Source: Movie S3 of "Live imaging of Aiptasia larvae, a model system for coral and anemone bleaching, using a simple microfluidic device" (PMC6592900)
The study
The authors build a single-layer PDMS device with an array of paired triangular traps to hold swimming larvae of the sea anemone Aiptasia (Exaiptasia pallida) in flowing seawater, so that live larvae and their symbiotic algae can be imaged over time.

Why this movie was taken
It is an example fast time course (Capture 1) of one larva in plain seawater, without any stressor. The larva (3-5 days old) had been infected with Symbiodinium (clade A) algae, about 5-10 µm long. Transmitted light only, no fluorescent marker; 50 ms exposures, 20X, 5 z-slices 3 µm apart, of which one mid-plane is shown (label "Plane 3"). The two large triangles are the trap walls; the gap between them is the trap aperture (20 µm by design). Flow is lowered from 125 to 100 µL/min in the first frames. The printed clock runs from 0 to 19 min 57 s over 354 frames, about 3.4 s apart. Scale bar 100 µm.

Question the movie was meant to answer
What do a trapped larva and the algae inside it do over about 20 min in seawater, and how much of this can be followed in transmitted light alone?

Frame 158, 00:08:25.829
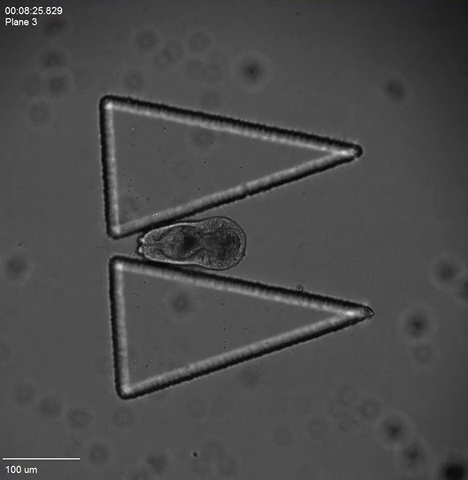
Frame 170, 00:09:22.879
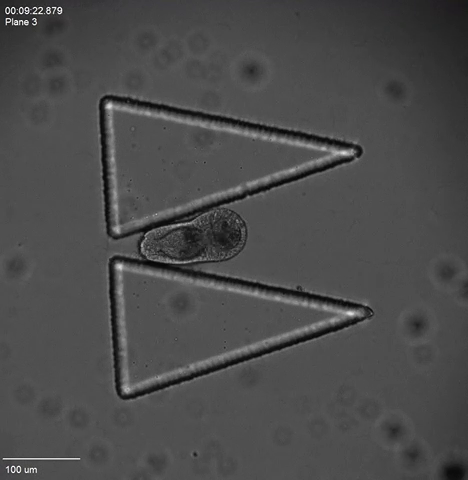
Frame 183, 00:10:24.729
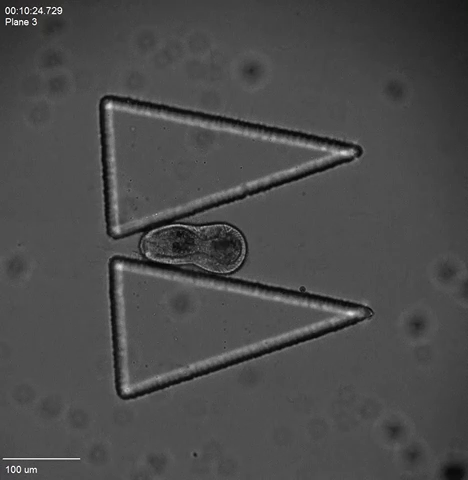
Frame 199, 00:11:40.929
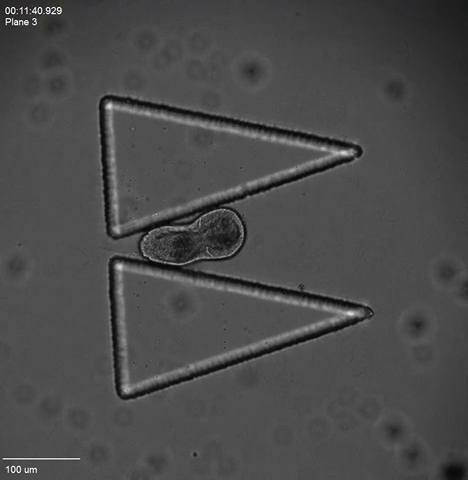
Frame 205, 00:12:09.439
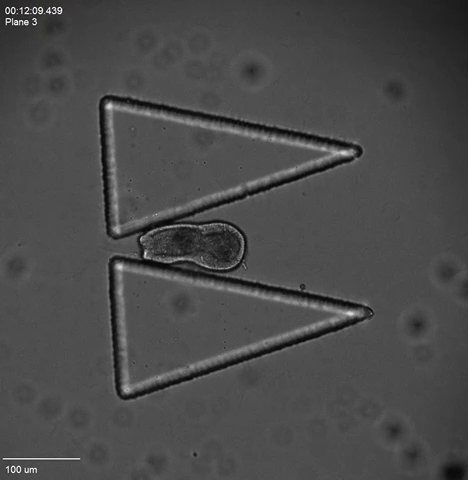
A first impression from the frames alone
The mouth opens and the oral end is remodelled in plain seawater, with no alga seen to leave. Until about 9:13 the larva has a thick pale oral cap crossed by a fine slit, and its endoderm ends well behind the tip. From 9:32 the lips stand apart, the cap is thin, and the inner outline runs almost to the lips (frames 172, 182, 192, 202). The dark cluster stays just oral to the waist. The larva has therefore probably widened, shortened or partly everted its pharynx without moving its presumed algae. Muscle relaxation, cavity pressure or suction from the trap could each do this. It matters because an open mouth in this device cannot by itself be read as bleaching or expulsion. The contrast between views is seen; the tissue mechanism is inferred.

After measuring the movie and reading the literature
Anemone larva opens mouth without visible algal loss
In one trapped sea anemone larva in plain seawater, the lips parted and the thick tissue plug behind the mouth thinned over about two minutes, and no alga was seen to leave.

What cannot be settled comes first. The tests that would identify the tissue movement and its cause (the other four z-planes, a flow step, a muscle relaxant) are not possible with these files. The mechanism is untested, and the result is one event in one larva.

What is seen is firm. For the first seven and a half minutes the aperture-facing end is a thick pale cap crossed by a hairline slit, with a dark boundary about 25 µm behind the tip. After rotation onto the body axis, the off-axis contrast of that boundary is 12.3-19.4 in 7 of 7 swing cycles up to frame 155 and 4.1-8.3 in 9 of 9 cycles afterwards. It falls in 6 of 6 bins of swing angle and direction. The lips brighten, protrude and part over 7:38-9:50; the reader's 9:13 is late.

Several measurements weaken the picture. An automatic lip-gap width did not separate the periods. On the axis the boundary partly returns in one later cycle (13.0) and after frame 291 (11.1), so the change is not complete or lasting. Wall sharpness drifts by about 5% during the opening, and rolling speeds up from roughly 65-75 s to 43-52 s per cycle. Neither explains parted lips, but both coincide.

No algal loss was detected. No frame of 354 shows a dark object in the tested area, while implanted 5 µm discs of 20 grey levels were found 300 of 300 times. The wall-shadowed edges of the aperture are not covered, and a single cell could pass between frames 4.8 s apart.

Mouth opening with straightening of the folded pharynx is the best reading. Ectoderm lines a prominent pharynx in young Aiptasia larvae, and the pharynx widens over days (PMC4726165); what is left as new is a similar-looking change in about two minutes in a live larva. Eversion is possible but weakly supported.

There is no clean repeat in 4 movies. In S4 (seawater) and S6 (DCMU) the oral end goes from rounded or narrow to an open collar by eye. S4 starts blurred with two alga-like cells already outside; S6 is drug-treated, though its collar precedes the expulsion at frame 19 by many frames.

The paper does not describe this. Fig. 5 shows the S4 larva despite its caption, and Fig. S4 shows a seawater larva with a broad oral end and algae inside. For this larva, an open, thin-walled mouth did not mean visible expulsion; how general that is remains untested.

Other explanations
Roll or tilt alone: FOR - the larva rolls, and rolls faster from frame 155. AGAINST - 6 of 6 swing/direction bins and all 16 cycles agree off axis; swing is only a proxy for roll. Likelihood 0.04.
Focus or plane shift: FOR - one plane; wall sharpness drifts about 5% during the opening. AGAINST - aboral texture is steady, oral detail gets sharper not blurrier, and lips separate physically. Likelihood 0.04.
Flow or trap suction as main driver: FOR - mouth faces the through-flow; Fig. S8A shows larvae being drawn or squeezing out through an aperture. AGAINST - the documented flow change is about 7 min earlier and the tip does not advance into the aperture. Likelihood 0.35; not tested.
Active muscle or pressure: FOR - the body shortens and relengthens later. AGAINST - nothing measured separates it from suction. Likelihood 0.45; not tested.
Damage or early de-mouthing: FOR - reported for dying larvae; Fig. S8C. AGAINST - the outline stays whole and rolling continues for 10 min. Likelihood 0.07.
Unseen release of one or two algae: FOR - frames 4.8 s apart, fast flow, incomplete area. AGAINST - none in 354 frames, test sensitive to implants. Likelihood 0.1.

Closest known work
Nearest opened paper: PMC4726165 (keyword passages). In fixed Aiptasia larvae the pharyngeal ectoderm shrinks and the pharynx widens from 2 to about 10 days. Same organ and similar end shape; what is left as new is that one live larva shows a comparable-looking change in about 2 min. Its pharynx identification is theirs, not measured here.
PMC6592900 (source, opened): algal expulsion via the mouth and de-mouthing in dying larvae; no opening without expulsion is described.
PMC13499137 (keyword passages): late Nematostella planulae contract with a muscular-hydraulic system; the passages returned do not describe mouth opening.
PMC13245902 and PMC2432043 (not opened; opening text only): whole-body contraction of Acropora larvae on dimming; algal expulsion during feeding in green hydra.

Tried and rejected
Whole-body segmentation leaked into wall halos; its area and length are not used. The automatic tip finder returned a constant. Automatic lip-gap width did not separate periods, so the lip claim rests on 14 hand-chosen views, which is a selection risk. The S6 control for release (residual 111 at frame 19, median 27) used a fluorescence overlay, so it was replaced by implanted discs in this movie. S4 and S6 were judged by eye, not measured; S4's first frames are blurred and two alga-like cells already sit in its aperture. Lasting loss of the cap is rejected: the line partly returns after frame 291.

